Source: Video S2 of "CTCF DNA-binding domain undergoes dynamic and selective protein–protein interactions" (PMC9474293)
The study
The authors use a light-inducible reporter (optoDroplet) in cultured human HEK293T cells to test how domains of the insulator protein CTCF behave. The CTCF DNA-binding domain (DBD, zinc fingers 3-7) is fused to mCherry and Cry2, a protein module that responds to blue light.

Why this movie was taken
It belongs to the basic description of opto-CTCF DBD after blue-light (488 nm) activation. If it is Video S2, it is a FRAP experiment: after a few pre-bleach images, a spot about 1.5 µm wide is bleached with a 561 nm laser for 2 s, then imaging continues; the bleached position is not marked in the two frames available. If it is Video S3a, it is an untreated time-lapse with no bleaching. Single greyscale panel, taken to be mCherry (the fusion protein). Printed clock 0 to 4 min 18.83 s, 191 frames. Scale bar probably 5 µm, as in the related figure.

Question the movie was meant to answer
How does the opto-CTCF DBD signal in the cell behave over time, and does it change at any bleached position?

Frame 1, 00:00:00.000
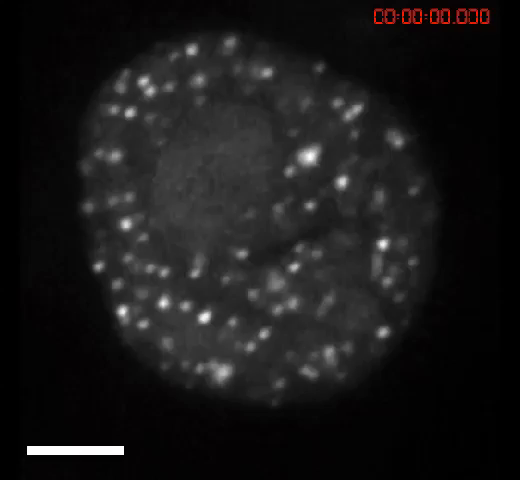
The cell is expressing a light-controlled version of the part of CTCF that touches DNA. CTCF normally binds its motifs through its zinc fingers and helps set chromatin loop boundaries. Here zinc fingers 3-7 are fused to mCherry and Cry2, which self-associates in blue light, so illumination multiplies the contacts between DBD molecules while they can still bind chromatin.

At time zero the fusion protein is already clustered: dozens of compact foci, mostly under 1 µm if the bar is 5 µm, stand above a dim dispersed pool. This fits earlier 488 nm activation, although without a dark-state image I cannot tell which foci light created. The rounded body, roughly 18 µm across, is probably the nucleus. Foci crowd its periphery and interior but spare a large, smooth, faintly labelled region, probably a nucleolus, with perhaps smaller ones lower down; no marker confirms this. A few larger, irregular foci may be neighbours touching or overlapping in depth.

The open question is whether these foci trade molecules with the dispersed pool. If a spot is bleached, recovery would indicate exchange, while lasting darkness would suggest tightly held protein. Without bleaching, the movie instead tests whether foci persist, move or fuse. One frame cannot distinguish liquid-like from solid-like assemblies.

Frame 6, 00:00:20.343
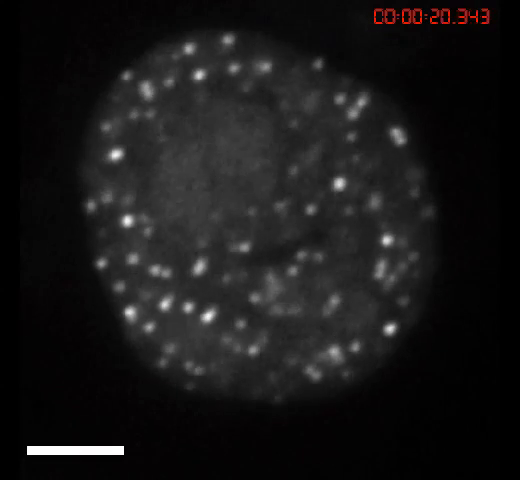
The fusion protein lost its fluorescence in two of its largest clusters, one beside the presumed nucleolus and one at the lower nuclear edge, while most other foci stayed bright. Both were steady through 2.6 s and gone by 17.8 s, across an unusually long pause in imaging. Selective loss during that pause strongly favours the FRAP reading: the 561 nm laser probably destroyed mCherry there, leaving dark protein in place rather than dissolving the clusters. Drift out of focus could remove one cluster, but less readily two together.

From 17.8 to 20.3 s neither site visibly refills, so bright DBD from the dispersed pool has not replaced the dark molecules within a few seconds. This is too early to call the protein immobile.

Unbleached foci mostly keep their neighbours, shifting slightly, as expected if chromatin binding or crowding restrains them. Near the upper left edge, some close pairs now look like single foci, possibly by fusion or overlap in depth.

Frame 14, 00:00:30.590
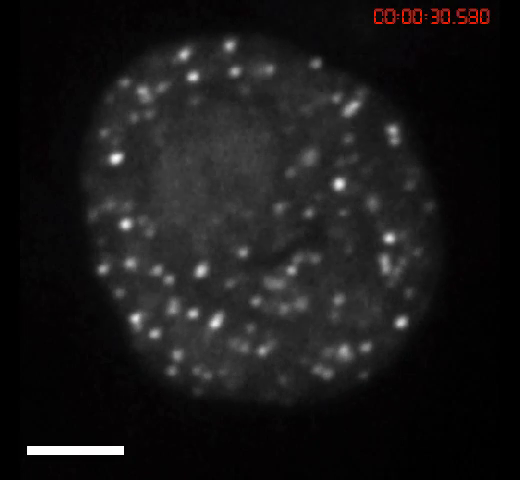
The nucleus is turning as a body, carrying its DBD foci with it: those along the lower edge move sideways by roughly half a micron, while those on the left side sink and those on the far right mostly rise. This adds up to a turn of about 2 degrees, probably driven by cytoskeletal forces or movement of the whole cell. Much of each focus's displacement is therefore not its own diffusion, and most foci keep their neighbours, as expected if chromatin or crowding holds them.

The bleached cluster beside the presumed nucleolus is already refilling. A faint haze in its original place, next to the same small companion, climbs steadily from about 15% to a third of its pre-bleach fluorescence, while a bright unbleached cluster changes by less than 10%. Bright DBD molecules are probably entering from the dispersed pool as dark ones leave. The lower-edge site lags, rising only to about a quarter.

Smaller motions sit on top. A bright focus at the lower left fades into an elongated smear from about 25-27 s, while an adjacent pair separates slightly; splitting or tilting out of focus could explain the fading. The possible fusion near the upper left edge looks less likely, since one such focus again shows two lobes.

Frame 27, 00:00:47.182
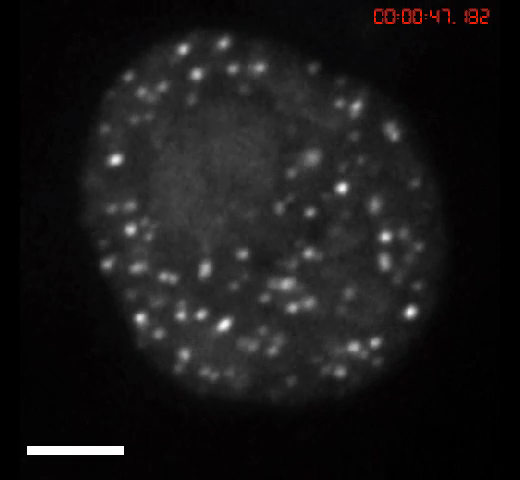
The nucleus keeps turning the same way, by only about another 1-1.5 degrees, mostly before 38 s, and slides sideways by about 0.2 µm. Foci at the lower edge move 0.2-0.7 µm and those at the top hardly move, yet a bright interior focus on the right sinks against the turn. The motion is therefore not purely rigid; chromatin is probably deforming or the nucleus tilting.

Below the presumed nucleolus, a chain of three foci persists to about 36 s. By 39.6 s its lower member has dimmed and the other two form a brighter, still lopsided focus. Coalescence or a change in depth could explain this. At the left, two foci draw closer but remain distinguishable, so contact does not lead to prompt merging.

The bleached cluster beside the presumed nucleolus gains a little more, to about 45% of its pre-bleach signal by around 38 s, then stalls. The lower-edge site is still only a haze at about 30%. At least 29 s after the bleach, exchange is therefore under way but incomplete, which argues against rapid turnover of the whole cluster.

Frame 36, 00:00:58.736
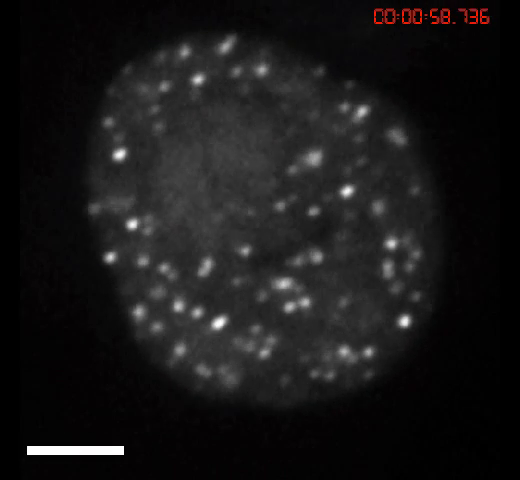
The nucleus has reversed its turn, so the rotation looks like rocking rather than steady spinning. Foci on the left edge now rise and those on the far right sink, while lower foci drift left and upper ones slightly right, about 2-3 degrees in all. Unequal displacements again suggest that the chromatin deforms or the nucleus tilts.

Most DBD clusters keep their neighbours through the reversal, as expected if chromatin or crowding holds them. The close pair below the centre remains separate, so proximity still does not produce prompt fusion. At the left edge, the pair that had been drawing closer blurs into a faint band by 57-59 s, alongside a dim focus at the rim. Tilting out of focus explains this more readily than coalescence, which should leave one bright body.

The bleached cluster beside the presumed nucleolus stays near 45% of its pre-bleach signal until about 54 s, then rises to just over half by 59 s, at least 41 s after the bleach. The lower-edge cluster reaches about 40%. Refilling over tens of seconds fits this, although tilt could sharpen the late rise.

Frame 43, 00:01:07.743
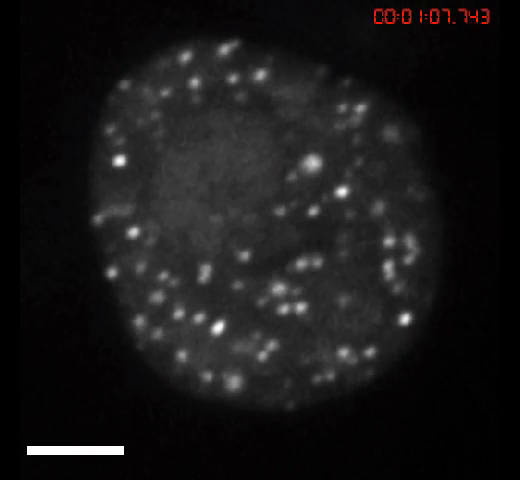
The nucleus rocks back again. Foci on its left edge sink by about 0.2-0.8 µm, while several on the far right rise slightly, a turn of roughly 1 degree the other way, combined with a downward shift of much of the interior. Unequal movement and fading of several left-side foci suggest tilt or chromatin deformation.

The more telling change is faster strengthening of both bleached DBD clusters. The one beside the presumed nucleolus becomes bright and round, from just over half to about 75% of its pre-bleach signal, and still sits beside its small companion. The one at the lower edge condenses from a hazy patch, roughly doubling to about 80%. Their continuity with the faint remnants seen earlier identifies them as the bleached clusters, so replacement of dark molecules is the likeliest cause, at least 50 s after the bleach. However, both brighten together within a few seconds and the lower one narrows, so tilt probably also brings them into better focus.

Below the centre, two neighbouring foci become similarly bright but remain separate, as does the close pair just beneath them, so proximity again produces no clear fusion.

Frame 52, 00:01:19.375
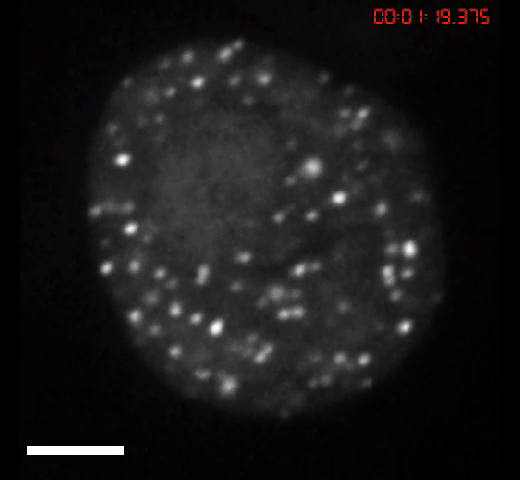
The nucleus reverses its rocking again. Left-side foci keep sinking slightly until about 1:13, then rise between 1:15 and 1:18 as those on the right sink, for a net turn of roughly 2 degrees. At the left edge, the blurred band resolves into a row of separate foci, which supports loss of focus rather than coalescence.

The bleached DBD cluster beside the presumed nucleolus stays bright and round through the reversal but gains nothing, holding near three quarters of its pre-bleach signal. Its recovery is slow or pausing about a minute after bleaching. The lower-edge cluster becomes hazier, then sharpens to about 90% as the nucleus turns back, so depth probably accounts for some of its apparent recovery.

On the far right, an elongated focus resolves into two. The upper one brightens abruptly by 1:18 while its neighbour dims but persists; tilt or local chromatin movement fits better than complete fusion. Below the centre, close pairs draw nearer without clearly merging.

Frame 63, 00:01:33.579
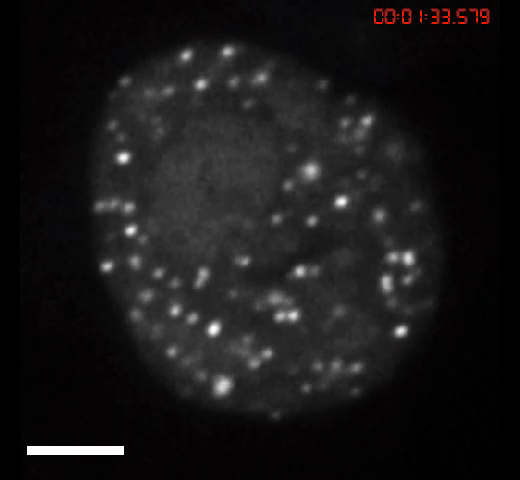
The bleached DBD cluster at the lower nuclear edge strengthens further. It brightens from a hazy body into a compact one under 1 µm wide between roughly 1:22 and 1:26, passes its pre-bleach brightness, then stays bright while the nucleus continues turning. Its persistence supports refilling, at least 75 s after the bleach, but quick brightening beyond the starting level suggests that the cluster also entered focus or recruited extra protein. Its counterpart beside the presumed nucleolus does not follow, slipping from about three quarters to two thirds of its pre-bleach signal, perhaps with tilt.

The turn continues in the same direction by about 1-2 degrees: foci on the far right sink by up to 0.5 µm and lower ones drift sideways, while left-side foci barely move, so chromatin is probably deforming or the nucleus tilting.

Close foci again resist merging. On the far right, the dimmed partner brightens again beside its neighbour, ruling out complete fusion there. Near the lower edge, an elongated focus resolves into two. At the top, one small partner disappears by 1:33 without its neighbour clearly brightening, which favours loss of focus.

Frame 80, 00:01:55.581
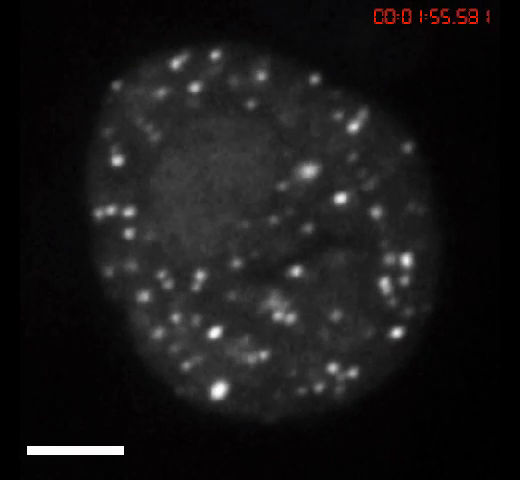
The DBD cluster at the lower nuclear edge becomes one of the brightest bodies in the nucleus, with a core that reaches the top of the display range by about 1:41, and stays bright through another reversal of rocking. At about 1.6 times its pre-bleach signal, against about 1.2 times for an unbleached cluster, it has done more than refill: better focus or net recruitment must contribute. Its counterpart beside the presumed nucleolus dips to about 60% near 1:37, returns to about 75%, and looks elongated by 1:55, perhaps because a neighbouring body or a different depth now contributes. The two have not recovered alike.

The nucleus keeps turning as before until about 1:44, then reverses: left-side foci sink and top foci shift left, some by over half a micron by the end. A left-edge focus fades while one on the upper right rim sharpens, again suggesting tilt.

Below the centre, a close pair blurs together near 1:41 but separates again, so that was not fusion. Just above it, another pair becomes a single focus by 1:55; the partner fades without lasting brightening of the survivor, leaving fusion or loss of focus possible.

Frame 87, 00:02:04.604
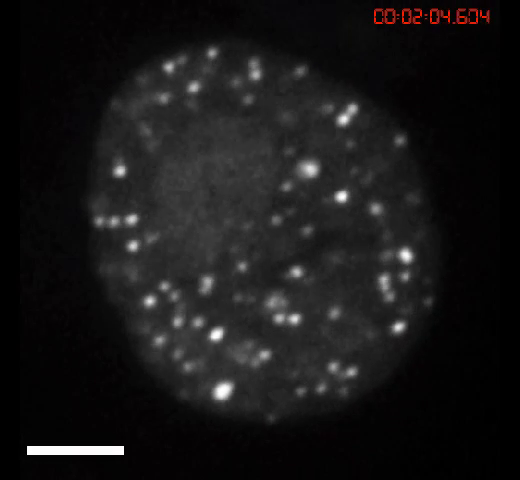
The nucleus keeps turning in the direction it took up around 1:44. Foci on the left sink by roughly 0.5 µm while those on the far right rise by about half as much, and upper foci shift left, for a turn of around 2 degrees. The row of three at the left edge travels together without merging, as expected if chromatin or crowding holds the DBD clusters locally. Foci fade at the upper left rim while others sharpen at the lower and right rims, so tilt probably continues.

The bleached cluster beside the presumed nucleolus looks round again, so its elongation at 1:55 was probably overlap or a depth effect. It holds just under 80% of its pre-bleach signal without clear gain, at least 107 s after bleaching. The lower-edge cluster stays bright, but its core is at the top of the display range, so further gain there could not be seen.

Close foci mostly separate or stay apart: elongated bodies at the upper right and far right resolve into two. Below the presumed nucleolus, one pair tightens into an elongated, lumpy focus, so contact is likely but fusion is unproven.

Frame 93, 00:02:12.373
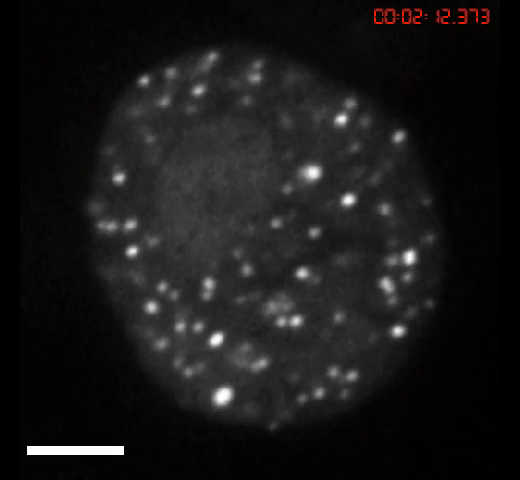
The nucleus has nearly stopped turning and its contents now shift unevenly. DBD foci on the left and along the lower edge sink by about 0.2-0.4 µm, while several inside the right half slide toward that side by 0.3-0.5 µm, more than the rim foci there. Chromatin deformation or a roll of the nucleus could produce this; roll gains support as one focus emerges at the upper left rim after about 2:09, another sharpens at the right rim, and one at the upper right fades.

The pair below the presumed nucleolus resolves into two foci again, so its contact did not lead to fusion. The upper right pair also spreads apart. Lower down, another pair forms one elongated body, with fusion again unproven.

The bleached cluster beside the presumed nucleolus gains again, from just under 80% to nearly 90% of its pre-bleach signal, at least 115 s after bleaching. Its recovery had therefore not reached a plateau, although a bright core with a dimmer shoulder shows that overlapping bodies may contribute. The lower-edge cluster stays at the display limit.

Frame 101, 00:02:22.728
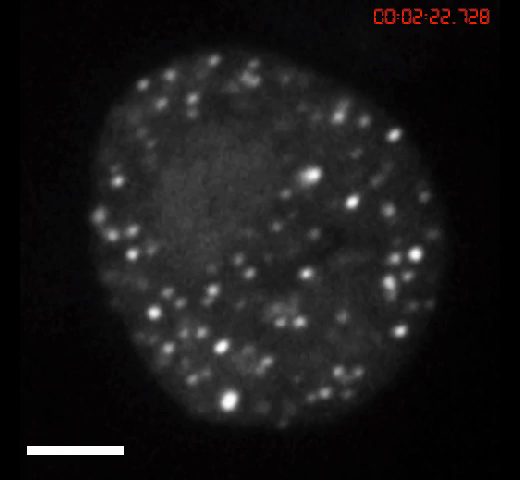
The nucleus resumes the turn it had nearly paused, in the same direction as since about 1:44. DBD foci on the left sink by 0.2-0.4 µm, lower ones slide sideways by about 0.3-0.4 µm, those on the far right rise slightly and upper ones shift left, roughly 1.5-2 degrees in all. One upper interior focus moves over half a micron, so chromatin is probably deforming too. A left-edge focus sharpens from about 2:17 and others sharpen at the right rim, consistent with continued tilt.

The elongated body in the lower interior separates into a brighter and a dimmer lobe, which argues against complete fusion there. Two touching foci in the left-edge row become mostly one by 2:21, though a faint remnant makes overlap or tilt as likely as coalescence. Pairs below the centre and on the far right spread slightly.

The bleached cluster beside the presumed nucleolus holds about 90% of its pre-bleach signal, at least 125 s after bleaching, and keeps its shoulder. The lower-edge cluster remains at the display limit, so its steady look cannot be read as a plateau.

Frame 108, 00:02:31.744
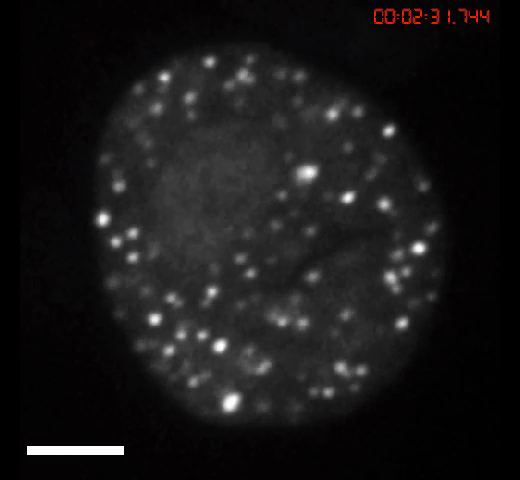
The nucleus keeps turning as it has since about 1:44, by roughly 2 degrees more. DBD foci on the left sink by about 0.2-0.4 µm, those on the far right rise by 0.3-0.4 µm, and upper ones shift left.

The interior does not simply follow. Two foci right of centre, on opposite sides of a dark, signal-poor groove, move about 0.3 µm apart as the groove becomes more distinct. Chromatin may be deforming there, or a fold in the nuclear envelope may be coming into view; no marker distinguishes these. The lower of the two foci fades gradually, while one at the left edge sharpens from about 2:28, so tilt probably contributes.

Close foci still resist fusion: an elongated body on the far right resolves into a brighter and a dimmer lobe, and the pair below the centre remains separate.

The bleached cluster beside the presumed nucleolus creeps up to about 94% of its pre-bleach signal, at least 134 s after bleaching, which fits slow, continuing exchange. It keeps its shoulder. The lower-edge cluster stays at the display limit.

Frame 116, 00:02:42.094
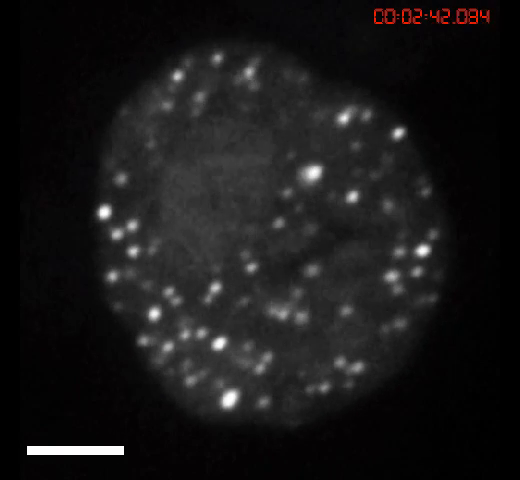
The nucleus reverses its rocking after almost 50 seconds of mostly one-way turning. DBD foci on the left sink slightly until about 2:36, then rise, ending 0.3-0.4 µm higher, while upper foci shift right by up to 0.7 µm and right-side ones sink slightly, a net turn of about 1.5 degrees. Toward the end, the upper right rim becomes indented and foci just inside it fade. The nucleus is probably deforming or rolling, perhaps under cytoskeletal force. Roll also fits foci sharpening at the left and lower left edges while others dim on the right.

The foci flanking the signal-poor groove move about 0.2 µm closer, so their earlier separation was not a lasting expansion.

In the lower interior, two elongated bodies resolve into distinct pairs, so contact there was not complete fusion. The bleached cluster beside the presumed nucleolus regains its pre-bleach brightness, at least 144 s after bleaching, while an unbleached cluster stays about 20% above its own starting level. The lower-edge cluster remains at the display limit.

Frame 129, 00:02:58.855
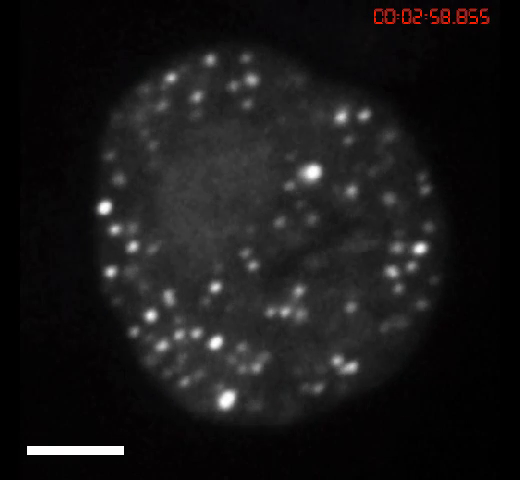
The nucleus finishes its previous turn by about 2:47, then turns briefly back before its contents shift together. DBD foci at the top move abruptly left by about 0.5 µm between 2:47 and 2:51 as left-side foci sink slightly and right-side ones begin to rise. By 2:58 foci on both sides lie about 0.2-0.3 µm higher than at the start, so little net rotation remains.

A bright focus on the upper right rim fades rapidly in that same step, while the pair inside the indentation sharpens, and the focus below the signal-poor groove gradually fades as one above it sharpens. Such opposite changes fit a roll of the nucleus better than dissolution of clusters, though neither is excluded.

In the lower interior, a blurred chain resolves into separate foci, again arguing against complete fusion. One pair nearer the left becomes a single elongated body only at the end, so contact or overlap is likelier than established fusion. The bleached cluster beside the presumed nucleolus edges slightly above its pre-bleach signal, at least 161 s after bleaching, as its core too reaches the display limit. Neither bleached cluster can now show whether it is still gaining.

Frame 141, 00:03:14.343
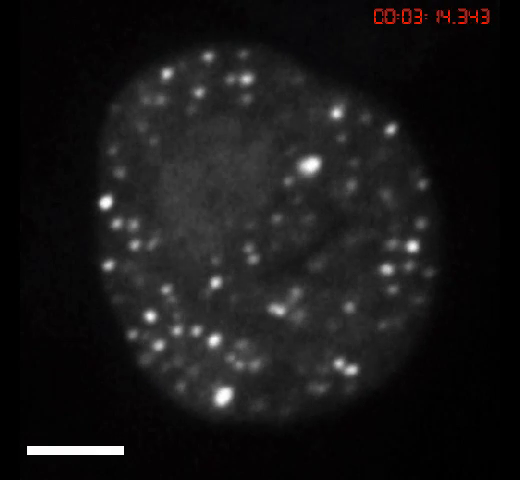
The nucleus shifts and deforms with little net turning. DBD foci on the left, along with the bleached cluster beside the nucleolus, rise by about 0.2-0.4 µm. Several on the right move inward by about 0.3 µm, while a lower right pair drifts slightly outward. Chromatin strain or roll could explain this unevenness. Roll is supported at the upper right, where a rim focus sharpens mostly by 3:14 as a neighbour inside the rim fades and interior foci dim.

The clearest contact is in the lower interior: two members of the row of three draw together from about 3:04, from roughly 0.7 to 0.4 µm apart, and form one bright, elongated body by 3:14. It has not rounded up, so coalescence is possible but overlap remains likely. The pair nearer the left, which had looked like one body, now shows a brighter focus with a dim tail, arguing against complete fusion.

Both bleached clusters stay bright at least 176 s after bleaching, but their cores are at the display limit, so a plateau cannot be told from slow gain. The nucleolar one's shoulder blends into a broader oval, so overlap still clouds its recovery.

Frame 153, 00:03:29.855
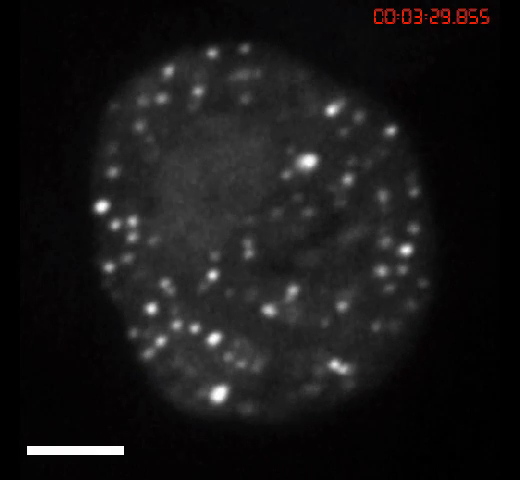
The nucleus turns back by less than 1 degree while changing shape. Right-side DBD foci sink and move inward by about 0.3-0.4 µm, lower right ones shift left, and upper foci move right, then back. Interior foci at the lower left rise by up to 0.4 µm, but the bright left-rim focus sinks slightly, so the motion is not rigid. Several left and right interior foci sharpen as an upper pair fades into a dim streak, again suggesting roll.

The best candidate for fusion is the lower interior body that had been joining. It stays elongated until about 3:24, then becomes compact. Its total fluorescence ends at about 85% of the two partners' sum, roughly a third above the brighter partner alone. Coalescence now looks more likely than loss of one partner from focus, though drift in depth could mimic it. Elsewhere contact is reversible: a close pair below the centre blurs into one elongated body at about 3:19-3:24, then separates.

Both bleached clusters stay bright at least 192 s after bleaching, near the display limit. The nucleolar one's dimmer shoulder is distinguishable again, so overlap, not merging, probably explains its broader oval.

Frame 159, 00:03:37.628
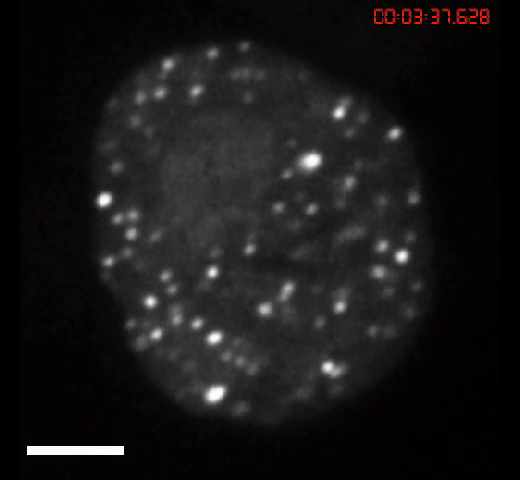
The nucleus keeps turning the way it began in the previous interval, by roughly 2 degrees, and more coherently than before. DBD foci on the left rise by about 0.3 µm, those on the far right sink by 0.3-0.4 µm, those near the upper right shift right and lower ones drift left. Most clusters ride with the nucleus, as expected if chromatin or crowding holds them.

Tilt probably accompanies the turn. Two interior foci above the signal-poor groove sharpen together from about 3:33, as does a streak beside it, while a focus near the right rim fades.

Most close foci again fail to merge. At the lower left, a touching pair spreads from about 0.4 to 0.8 µm. Below the presumed nucleolus, one member of a pair fades to a faint remnant without its partner brightening, so loss of focus fits better than fusion. The lower right body keeps two lobes, now unequal. By contrast, the compact body in the lower interior stays single, as coalescence would predict.

Both bleached clusters stay bright about 200 s after bleaching, at the display limit; the nucleolar one's small neighbour remains separate.

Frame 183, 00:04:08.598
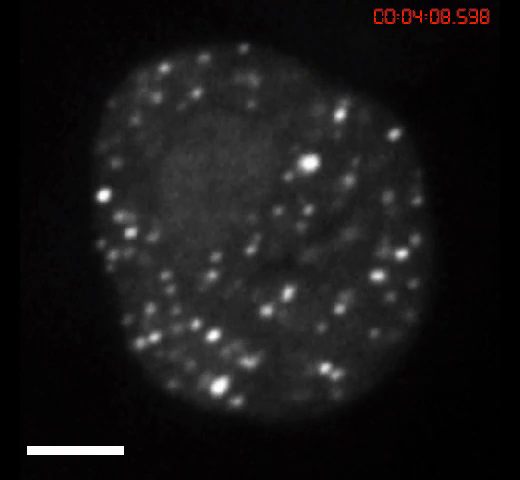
The nucleus rocks both ways, then deforms or rolls. Until about 3:48-3:53, left and upper-left DBD foci sink, lower ones slide sideways and some far-right ones rise, reversing the previous turn. By 3:58 the turn reverses again, with the left-rim focus rising and right-side foci sinking until about 4:03. Lower-edge foci end about 0.4 µm higher while several upper ones end about 0.2 µm lower, so the visible nuclear section shortens. Roll probably contributes: one lower-left focus dims as another sharpens at the nearby rim.

In the lower interior, two faint members of a row draw together from about 3:53 and form an irregular body by 4:03-4:08. It has not rounded up, so overlap remains as likely as coalescence. The lower right body resolves into two foci, again arguing against complete fusion.

Both bleached clusters stay bright at least 230 s after bleaching. The nucleolar one fluctuates by about 10% around or just above its pre-bleach signal as the nucleus rocks, which fits a recovered cluster, but display saturation keeps the exact extent of exchange open.

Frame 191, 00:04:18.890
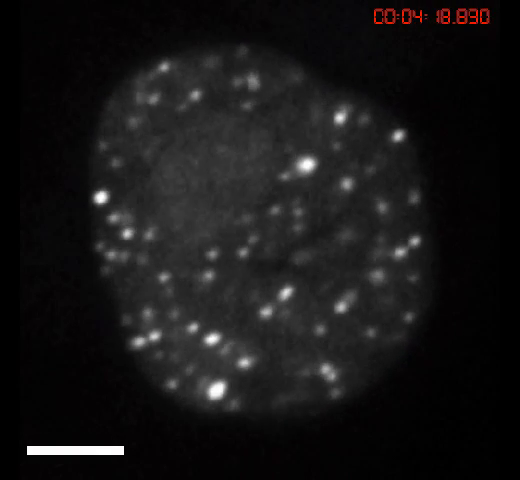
The nucleus nearly stops turning and most of its DBD foci settle downward by about 0.1-0.2 µm. Local motion exceeds this drift: one interior focus near the presumed nucleolus slides about 0.5 µm while dimming. A right-interior focus fades from about 4:13 as two near the right rim sharpen, again fitting roll.

Below the nucleolar region, an elongated body resolves into two foci. The lower right pair closes from about 0.7 to 0.4 µm but keeps two lobes. The irregular lower-interior body becomes a more compact oval without clear brightening, so coalescence or a partner leaving focus remains possible.

Both bleached clusters stay bright to the end, at least 241 s after bleaching. The nucleolar one dims slightly but still matches its pre-bleach signal, and the lower-edge one stays well above its own. Their saturated cores mean that these values are lower limits. The DBD therefore exchanges over tens of seconds to minutes within persistent, restrained assemblies, while the mobile fraction remains uncertain because focus and net recruitment also change the signal.

